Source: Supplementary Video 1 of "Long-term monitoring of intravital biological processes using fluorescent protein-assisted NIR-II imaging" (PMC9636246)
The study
The authors test infrared fluorescent proteins as genetically encoded probes for imaging in the second near-infrared window (NIR-II). They made mice with iRFP713 knocked into the Rosa26 locus behind a lox-stop-lox element, so that the probe is expressed only where Cre recombinase removes the stop.

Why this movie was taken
It is part of the first evaluation of these mice. Newborn whole-body reporter pups (iRFP713 flox/flox; EIIa-Cre) and control littermates without Cre (iRFP713 flox/flox) are filmed. Greyscale is NIR-II fluorescence: 690 nm laser excitation, emission beyond 900 nm, wide-field InGaAs camera; brighter means more detected signal. It is a single view with no labels, clock or scale bar; frame interval and exact pup age are not stated. The frames do not label which animals are reporters or controls, and it is unsure how the controls are placed in the field.

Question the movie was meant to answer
What NIR-II signal, if any, do newborn animals of each genotype give, and how is it distributed over the body as they are filmed?

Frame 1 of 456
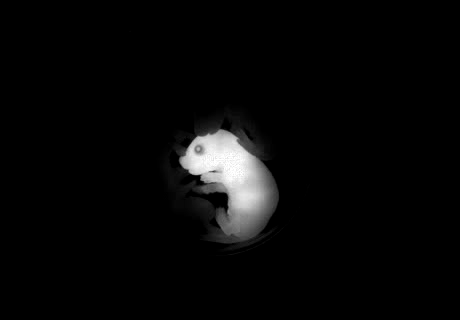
The newborn pup in the centre is almost certainly a whole-body reporter, because strong NIR-II signal comes from its head, trunk, limbs and skin together. In reporter animals, EIIa-Cre acts in the early embryo and removes the stop cassette before tissues diverge, so most descendant cells can make iRFP713 from the broadly active Rosa26 locus. The protein fluoresces only after binding biliverdin, which cells make by breaking down heme; its emission peaks near 713 nm, and the camera collects only the long tail beyond 900 nm. Littermates without Cre keep the stop and should show only background, so the film tests whether the signal depends on recombination.

The pup lies on its side with limbs flexed. Signal is strongest over the cheek, neck and shoulder, where it looks near saturation, and falls toward the back and rump. Tissue thickness, body curvature and uneven illumination could all produce this, so brightness does not map directly to expression. The eye shows a dark ring around a brighter centre, probably pigmented eye tissue absorbing light around the pupil and lens. Dim, body-like shapes beside it may be controls, faintly visible through autofluorescence or light scattered from the bright pup. One frame cannot yet show movement.

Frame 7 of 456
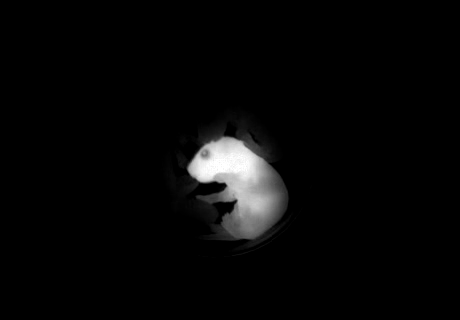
The pup is alive and moving: its head and forebody slide back and down by a few percent of body length as the back rounds, the nearer forepaw is drawn back from beneath the jaw and folds up until it overlaps the angle of the jaw, and the hind paw turns so that its toes stand apart. The neighbouring bodies touching it shift almost as far, so much of the head's displacement is movement of the whole group, but the changes in joint angle look like the pup's own muscle activity. Newborn rats are known to make largely uncoordinated movements generated by the spinal cord under brainstem influence [PMC5494195], and newborn mice probably do the same, though a response to handling or contact with littermates is also possible here.

The whole body keeps its strong signal. The nearer forelimb now looks dim where it lies against the brighter cheek, and the trunk's bright areas shift as it bends. iRFP713 levels probably cannot change this quickly; altered tissue depth, surface angle and position in the laser beam explain it better. The neighbours remain faint throughout, consistent with their being controls but not proof of genotype.

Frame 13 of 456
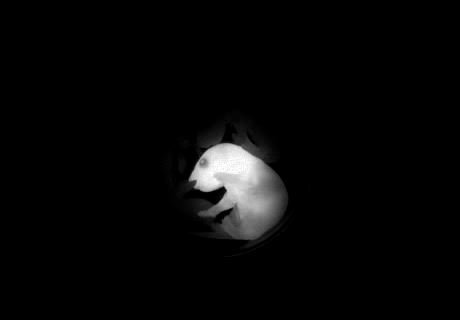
The pup flexes its neck further and sweeps one forelimb down toward its belly. The head sinks and the muzzle points downward while the rump and back hardly move, so this is movement at the joints and not drift of the group. The forelimb holds nearly still at first, then swings down in a few frames; the other forepaw stays folded while the cheek slides past behind it. Such independent limb movement fits the loosely coordinated motor output known in newborn rodents, though contact with a littermate could have triggered it.

A notch also deepens at the mouth. The pup may be opening its jaw, but a faint neighbouring body part reaches the same place and is probably lying across the lips or between them, blocking the bright tissue behind it. That part stays dim even against the reporter, consistent with little iRFP713 of its own.

The swinging forelimb brightens as it moves, again better explained by its angle and illumination than by new protein.

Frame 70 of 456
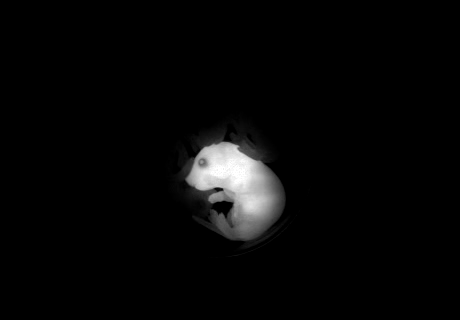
The pup tucks a little further at first and then comes out of the tuck: its neck extends slowly and its muzzle lifts and pushes slightly forward. The lower forelimb first reaches further toward the belly, then reverses, folding gradually up beneath the chin, while the hind foot comes forward with its toes apart. Back and rump keep their outline throughout, so this is neck extension with refolding of separate limbs and not a stretch of the whole trunk. It is probably the pup's own motor activity, though the littermates pressing on it may contribute.

The notch at the mouth was overlap and not jaw opening: the littermate's dim part slides up the snout toward the eye and leaves intact lips behind. Another littermate part, with a jagged edge that may be toes, comes to lie over the nape and hides the bright tissue there. Both stay dim where they cross the reporter, so they block its light and emit little themselves, again as expected without recombination.

The near-saturated zone stays over cheek and neck without a lasting spread, while the flank brightens by about a fifth with its outline almost still. A slight roll or change of illumination could do this at constant iRFP713.

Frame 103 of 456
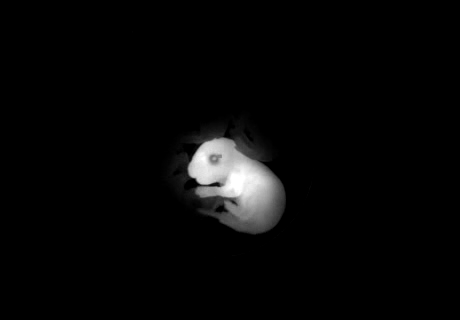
The pup goes on lifting its head, rests with its neck extended, then breaks into a fast bout of movement involving several body parts. The muzzle first rises by about a tenth of the curled body's length, mostly within ten frames or so, and then hardly moves before a gap opens between jaw and shoulder. In the last few frames the head turns, bringing the eye further back from a foreshortened snout, while the nearer forelimb reaches forward beneath the chin, the hind limb changes posture and the rump draws up. That forelimb probably lay folded over the jaw before, as the dim patch there. Quiet spells broken by bursts are typical of newborn rodent motor activity, but contact could also have triggered this one.

The dim body under the chin shows a faint eye-like ring until the forelimb swings across it, so it is probably a littermate's head: anatomy is detectable at a small fraction of the reporter's signal, fitting autofluorescence or scattered light.

The brightest zone leaves the cheek for the neck and shoulder already during the head lift and stays there through the turn, again pointing to geometry over iRFP713 level.

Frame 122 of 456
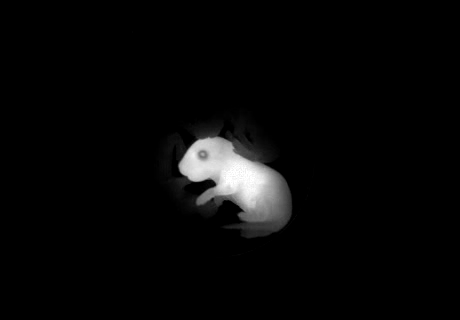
The pup first completes its tuck and then uncurls. The head draws back a little more and the rump rises, carrying the tail across the forepaw, while the nearer forelimb swings slowly downward from the shoulder. After a near-pause the trunk lengthens, the hindquarters pull away from the forepaw, and finally the neck and muzzle push forward while the back edge stays almost in place. Opening of the space below the belly shows real straightening of the body, not drift. Back and neck extensor muscles probably drive it, perhaps with the limbs pushing against littermates or the floor.

The long tapering part that crosses the forepaw and is then drawn off it is probably the pup's own tail, since it runs back into the rump; a blunt part below it, also continuous with the rump, is probably the other hind foot. The tail looks dim and hides brighter tissue behind it, probably because it is thin and lies toward the edge of the illumination. This weakens my earlier reasoning: dimness during overlap alone does not show that a part lacks recombination.

The brightest zone broadens from shoulder to flank, now mottled by probable detector saturation, so signal there cannot report iRFP713 level.

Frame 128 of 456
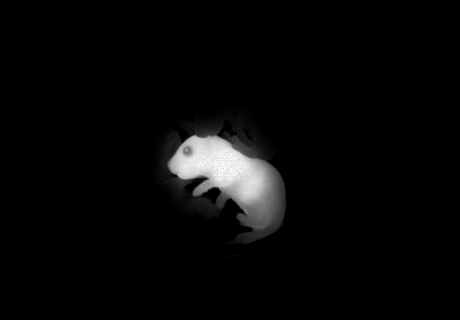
The pup slides forward as its extension reaches its limit and its hindquarters follow. Its muzzle advances steadily by about a tenth of body length and then slows, while the edge of the lower back and rump moves forward nearly as far and swings downward, so little further straightening is needed to explain the head's travel. The pup probably pushes or pulls itself along with trunk and limb muscles. The eye moves further than the muzzle and nears the forehead outline as the snout shortens, so the head is also rotating slightly away while pushing under the littermate at its crown.

The nearer forelimb lifts toward the chin, uncovering a dimmer limb that joins the chest, probably the other forelimb. The tail swings down off the nearer hind limb, moving with the rump, which supports its identification.

The saturated zone moves from shoulder and flank onto neck and cheek. A fixed beam should instead have reached further back as the pup slid forward, so changed surface angle, or perhaps shifting illumination, fits better; nothing suggests iRFP713 redistributing between tissues.

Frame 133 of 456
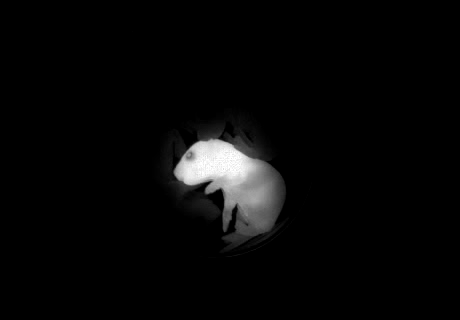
The pup ends its stretch and curls again: its muzzle retreats steadily and sinks while the back rounds, the rump tucks beneath the trunk and the hind limb folds against the belly. Front and rear of the body move together, so trunk flexors probably take over as the extensors relax, though passive recoil may add to it. The littermate at the crown largely loses its overlap as the head draws back.

The forelimbs do opposite things. The nearer one jerks, blurring briefly, then shortens toward the chin, while the other unfolds and reaches down toward the hind feet. Such uneven limb use fits the loosely coordinated bursts described earlier. That second limb is clearly visible but dimmer than the chest, as expected of a thin part.

The near-saturated zone stays almost in place as cheek and neck slide back through it, which favours a fixed beam more than I allowed last time. The flank dims without travelling far, probably because curling changes its surface angle and height, not its iRFP713 content.

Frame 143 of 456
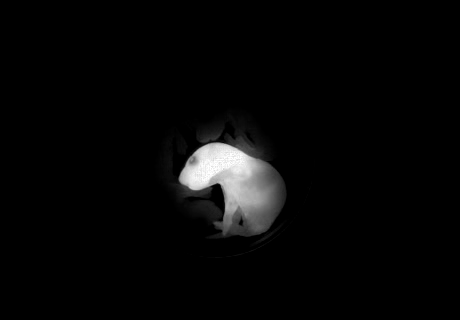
The pup completes its curl and settles into a tight flexed posture: the neck bends so the muzzle sinks toward the chest, while the hind feet come forward under the belly to meet the reaching forepaw. Most movement comes early and then nearly stops, so flexor activity has probably given way to holding the posture or to relaxation into a resting curl. Retreat of the head also frees the crown from the littermate, leaving a dark gap between them.

The nearer forepaw folds up as the jaw comes down, passing from a free paw below the chin to a dim patch over the jaw and cheek. This directly supports my earlier guess about that patch. It also shows that a limb of the reporter itself, clearly fluorescent against the dark background, can look dark over brighter tissue: it probably scatters and absorbs light from the cheek while contributing less itself. Contrast here cannot indicate local loss of iRFP713.

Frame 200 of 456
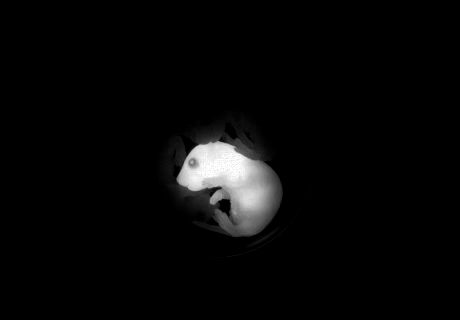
The pup keeps its curled trunk but refolds its lower forelimb. The limb stays stretched to the hind feet at first, then lifts, bends at the elbow and finally hangs below the chin with the paw drooping, after which it nearly stops. This gradual flexion without a matching trunk movement points to local activity of the limb's flexor muscles, though elastic recoil may help; it is slower than the earlier jerks. The hind foot stays forward and is left uncovered, while the nearer forepaw slides a little along the jaw.

The head turns slightly toward the camera, so the eye becomes a rounder ring set further from the facial outline. Newborn mouse eyelids are known to be fused, so this ring is probably pigment absorbing light beneath thin skin. The littermate regains contact with the crown early, and another part again overlaps the nape.

The flank brightens gradually as the body shifts, probably from altered angle and illumination; new iRFP713 need not be invoked.

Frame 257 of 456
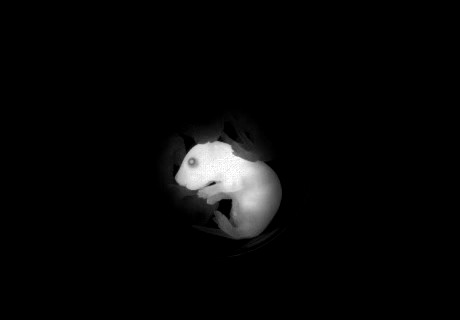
The pup lowers its nearer forelimb off its face while the trunk keeps its curl. The paw slides steadily down across the jaw, its toes emerge below the chin, it nearly pauses, and then a gap opens between limb and jaw. The mouth stays closed, and the muzzle lifts only slightly, so most of the separation comes from the limb. Shoulder depressors or extensors may drive this slow motion, but relaxation and gravity could do the same. The other forelimb's drooping paw straightens a little and becomes partly covered, with the hind foot almost still, so activity remains local to the forequarters.

The emerging paw confirms that the patch over the jaw was this limb. It stays about as bright once the glowing cheek is no longer behind it, so much of its light is probably its own iRFP713 signal, with no local loss.

The littermate's toe-like edge creeps further over the nape, but its cause is unclear.

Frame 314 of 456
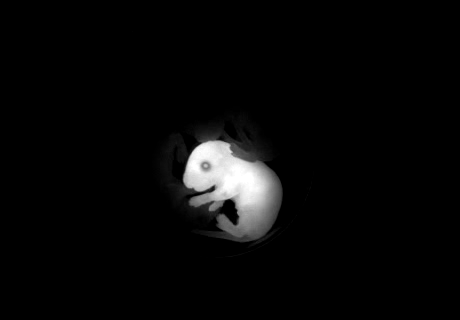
The pup first moves its nearer forelimb back and forth, then breaks into a quick turn of the head. The limb drops away from the jaw, pauses, rises partway back, then lowers again, while head and trunk stay almost still. That reversal weakens my earlier suggestion that relaxation and gravity alone lowered it; alternating activity of shoulder muscles is more likely.

Only in the last four or five frames does the head swing. The eye moves about half as far again as the muzzle, leaving a foreshortened snout, so the head rotates toward the camera and draws back. Both forelimbs separate below the chin, the nearer reaching forward, and the belly edge pulls away from the hind foot, so the trunk probably shifts too. This resembles the earlier quiet-then-burst pattern, although contact could have triggered it.

The cheek loses its saturated mottling while shoulder and flank brighten with the turn. Opposite changes this fast fit altered surface angle, height or illumination, not iRFP713 level.

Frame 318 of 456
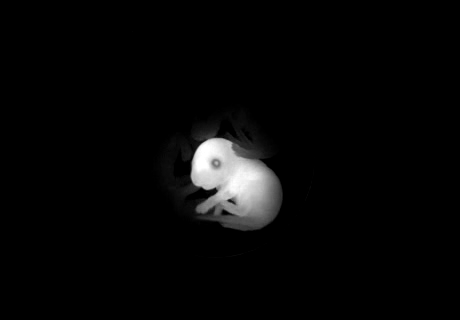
The pup carries the burst through its whole body and curls tightly. Its hip and trunk flexors probably contract together: the rump rises with increasing speed, the back rounds, and the hind foot travels up beneath the belly until it overlaps the forelimbs, shrinking the space there to a small gap. The tail is carried upward with the hindquarters, so the pelvis itself is tucking.

The head draws back steadily over the same frames, with the eye again moving further than the muzzle, which extends the rotation toward the camera. The nearer forelimb at first keeps its forward reach, then swings downward late, widening the gap beneath the jaw. This staggered timing fits loosely coordinated newborn activity; contact between hind foot and forelimb could also have displaced the limb, and a littermate could have triggered the bout.

The face in front of the eye becomes near-saturated while the shoulder's brightest zone recedes, better explained by changed geometry under the beam than by iRFP713 level.

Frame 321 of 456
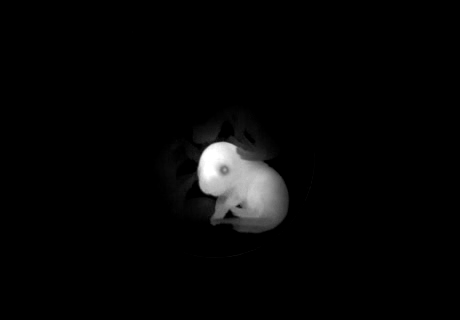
The pup carries the burst on by pulling its nearer forelimb back and bowing its head, while its whole body slides backward. The forelimb moves first and fast enough to blur: the paw leaves its forward reach and swings down and back until it passes behind the tail, and the limb comes to hide the other forelimb. Shoulder retractors probably drive this, since the paw travels further than the trunk.

The back retreats steadily throughout, then head and rump drop together at the end. The head sinks further than the rump, closing most of the space beneath the jaw, so neck flexion adds to a slide or partial roll of the body. Pushing against the floor or littermates could contribute.

The saturated zone travels with the face and spreads over the forehead while shoulder and trunk dim. A fixed beam alone explains this poorly; changed head tilt and height, or automatic display scaling, fit better than altered iRFP713.

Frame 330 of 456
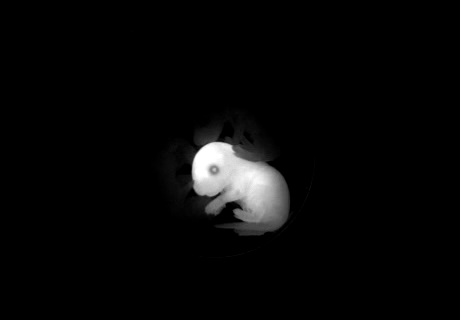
The pup reverses its tuck from the front end. A brief dip of head, rump and tail comes first, then the neck and foretrunk extend steadily, carrying the head forward and slightly up while the back and rump stay almost still. Extensors of the neck and upper back probably take over from the flexors, with some elastic recoil, so the burst passes from flexion into a slower extension.

The eye advances more than the muzzle and nears the facial outline, so the head is turning back toward profile. The nearer forelimb swings forward from the shoulder, drawing its paw clear of the tail to reach beneath the chin. That separation leaves the hind foot, itself nearly still, exposed with its toes visible. The littermate's edge over the nape shifts forward too, probably dragged by contact.

Shoulder and flank brighten while the forehead stays near-saturated. Body angle, illumination or display scaling could explain this; new iRFP713 is unlikely so quickly.

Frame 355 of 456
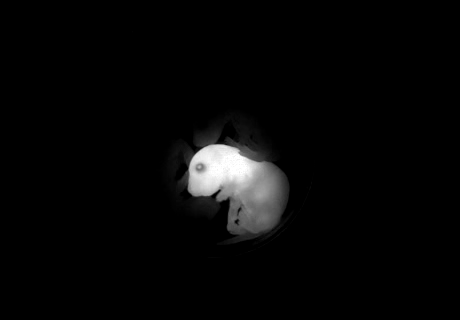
The pup carries the burst on, turning its head back to profile and stretching its other forelimb downward. The eye advances much further than the muzzle, so rotation away from the camera outweighs the forward push. Meanwhile the forelimb emerges behind the nearer one, slowly at first, then straightens quickly until its paw reaches the hind foot. Elbow and shoulder extensors probably drive it, since the back hardly moves. The nearer forelimb instead shortens beneath the jaw, again showing independent limb control.

The hind limb and tail join late, dropping together as the rump shifts, perhaps with hip extension or a slight roll of the pelvis. Movement then slows. A littermate's part notches the snout midway but finally leaves its outline intact, so the mouth did not open there.

Neck and shoulder become near-saturated while trunk, hind limb and tail dim within a few frames. This suggests altered body angle or illumination; iRFP713 loss would not be so fast.

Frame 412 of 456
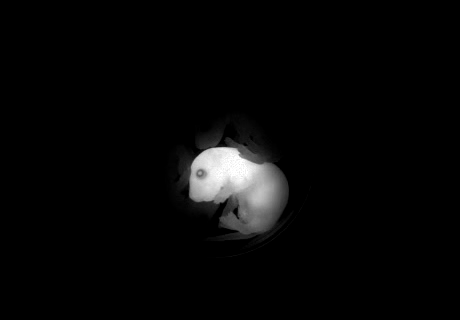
The pup winds the burst down by bowing its head and folding into a resting curl. Neck flexion comes first: crown, eye and muzzle sink together while the back stays almost in place. The hind foot then pushes forward beneath the belly with its toes spread, crossing the other forelimb, whose lower part tilts forward and is partly hidden behind it. Hip flexors probably drive the foot, which may displace the forelimb by contact. The tail swings forward too, suggesting a slight pelvic tuck.

The lowering jaw meets the nearer forepaw and largely closes the gap between them, so the paw need not have moved actively. After this early phase the posture barely changes, consistent with relaxation or low holding tone; sleep cannot be judged here.

The flank brightens by the end, unevenly and continuing after the limbs settle, as in the earlier quiet curl. Slight body roll, illumination or display scaling could explain it, so it is not evidence of new iRFP713.

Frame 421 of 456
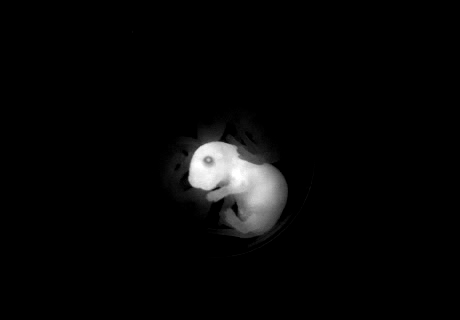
The pup breaks its resting curl with another burst that starts at the head. Crown, eye and muzzle rise slowly at first, then speed up, and the eye shifts backward while the muzzle hardly does, so the head lifts and also rotates toward the camera. Neck extensors and rotators probably drive this, since the back stays almost in place. The nearer forelimb extends forward as the jaw rises, and together they open a gap beneath the chin. The hind foot and tail follow late: the foot draws back and narrows, uncovering the other forepaw, while the tail lifts. This order, head first and hindquarters last, repeats the earlier quiet-then-burst pattern. That favours internally generated activity, but a littermate's touch is not excluded.

The neck loses its saturated mottling while face, trunk and hind limb brighten within a few frames. Such rapid, opposite changes fit altered surface angle, illumination or display scaling, with iRFP713 content unchanged.

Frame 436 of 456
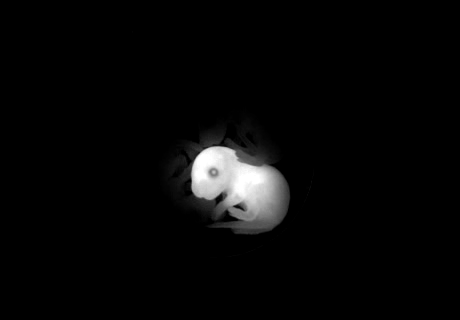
The pup carries the burst into a tuck, led this time by limb and hindquarters. Its nearer forelimb swings quickly down from the shoulder, probably through limb retractors, partly covering the other forelimb. Then the hind foot draws up beneath the belly and the lower edge of the rump lifts, suggesting hip flexion with a pelvic tuck. The head sinks last and fastest near the end, while the eye moves further from the facial outline, so neck flexion combines with continued rotation toward the camera. My head-first order therefore held only for the burst's onset and is not a fixed sequence, in keeping with loosely coordinated newborn activity.

A dim, blunt part appears late below the tail. The same part came into view with both earlier strong tucks and each time ran into the rump, so it is probably the pup's other hind foot, exposed as the pelvis turns.

Shoulder and forehead become near-saturated while the muzzle dims. The forehead's bright zone travels down with the face, so changed head tilt and height fit better than a fixed beam alone or altered iRFP713.

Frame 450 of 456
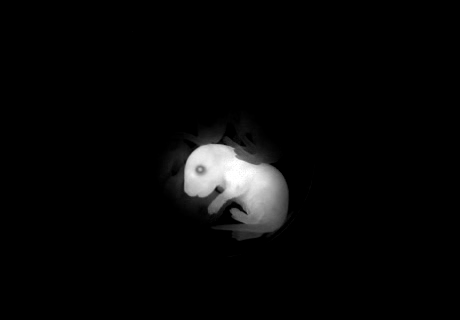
The pup reverses its tuck into another extension, which begins at the hindquarters. The rump and tail drop early while the head still sinks slightly; then neck and foretrunk extensors probably take over, carrying the head forward and a little up, fast at first and then slowing. The upper back hardly moves, so this is mainly straightening and not drift. The eye advances further than the muzzle, so the head also turns back toward profile. The nearer forelimb swings forward and up more gradually, and the space beneath the belly widens around the nearly still hind foot.

The part below the tail drops with the rump and shows toes. This favours the pup's other hind foot, though a littermate's is not excluded.

The forehead dims while the neck and shoulder become saturated and mottled, repeating the shift seen when the previous burst relaxed. Such posture-linked changes probably reflect surface angle and illumination at steady iRFP713 content.

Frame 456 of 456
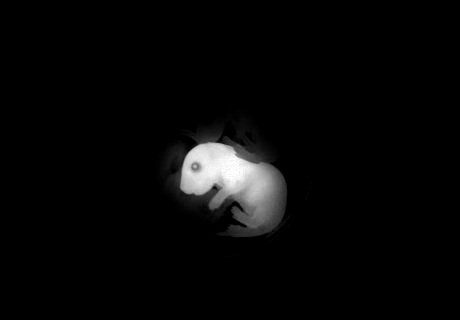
The pup shifts forward, slowly at first and faster near the end. Its head moves forward and up, and in the last few frames the edge of the lower back and rump slides the same way just as far. Most of this late travel is therefore movement of the whole body and not further straightening; the pup may be pushing itself along with trunk and limbs, or littermates may be moving it. The extension seen before probably contributes only to the early part. The eye advances slightly more than the muzzle and nears the facial outline, so the head keeps turning toward profile.

The hindquarters change posture late: the tail swings down while the toed part below it rises, so their outlines cross and the toes emerge above the tail. Their opposite movement shows separate structures and fits the pup's other hind foot.

Neck saturation spreads as trunk and tail dim, again better explained by geometry, illumination or display scaling than by iRFP713 change.

The film ends with this pup strongly fluorescent over its whole body and its neighbours faint, as expected if Cre recombination enables the signal, although unlabelled genotypes leave that comparison unproven here.

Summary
One pup, probably a whole-body reporter, shows strong NIR-II signal over head, trunk, limbs and tail from frame 1 to 456, while neighbouring bodies stay faint. In reporter animals, early EIIa-Cre activity removes the stop cassette, so most descendant cells can make iRFP713, which fluoresces after binding biliverdin from heme breakdown [PMC10511041]. The camera collects its long-wavelength tail.

The pup moves in bouts; only frame numbers are available for timing. It tucks (1 to about 20), extends its neck and refolds its limbs more quietly (about 20–97), then turns and tucks again (about 98–112), uncurls and slides forward (about 115–128) and curls (128–143). A long quieter stretch includes slow, local forelimb movements (143–about 310). A burst of head turning, tucking and extension follows (about 310–366), then a resting curl (to about 414) and another burst (about 415–456). Head, limbs and hindquarters join in varying order, fitting loosely coordinated newborn motor activity, although contact could contribute. Regional brightness changes with posture within a few frames, so geometry, illumination or display scaling explains it better than changing iRFP713 content.

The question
The movie answers this partly. The presumed reporter gives strong signal throughout the body (frames 1, 122, 257, 355, 456), usually brightest over cheek, neck or shoulder and weaker toward rump, feet and tail. That pattern shifts with posture, and saturation and tissue thickness prevent reading it as expression level. Surface light also cannot show which internal organs contribute.

Adjacent bodies remain much dimmer in the same frames, as expected without Cre recombination, but are not signal-free: outlines and a probable eye ring are visible (frame 92). Beside the reporter's head and nape they reach only about a tenth to a fifth of its typical displayed brightness, and they fade to black within about a quarter of its curled body length. The same spot also tends to dim as the reporter moves away. Much of the neighbours' visible light may therefore be reporter light scattered off their skin, which this view cannot separate from autofluorescence or from a narrow illumination spot. Their genotypes are unlabelled, so the control comparison is suggestive.

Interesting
The pup alternates quiet spells with multi-joint bursts (frames 143–366 and 366–456). This could reflect spontaneous spinal and brainstem activity, as known in newborn rats [PMC5494195]. I am fairly sure of the pattern, but not of its cause or sleep state. Filming isolated pups with EMG, with and without gentle touch, would separate internal drive from contact.

A bright patch on the mid-flank, separate from the shoulder zone, appears in frames 1, 257 and 355. It keeps its distance from the back edge up to about frame 300, but from about frame 350 lies nearer the back and further toward the head, and it vanishes as a separate peak in several postures. It could reflect milk-filled stomach or liver with different biliverdin supply, seen through a trunk that rolls, or merely curvature and illumination. Confidence is low. Unsaturated imaging under even light, before and after feeding, followed by organ imaging and biliverdin measurement, would test this.

The eye keeps a dark ring around a brighter centre through all turns, although mouse eyelids are closed at birth [PMC3469352]. Pigment probably absorbs excitation or emission, while lens or retina contributes the centre. I am sure of the ring and moderately sure of pigment. Albino reporter littermates and eye sections would test it.

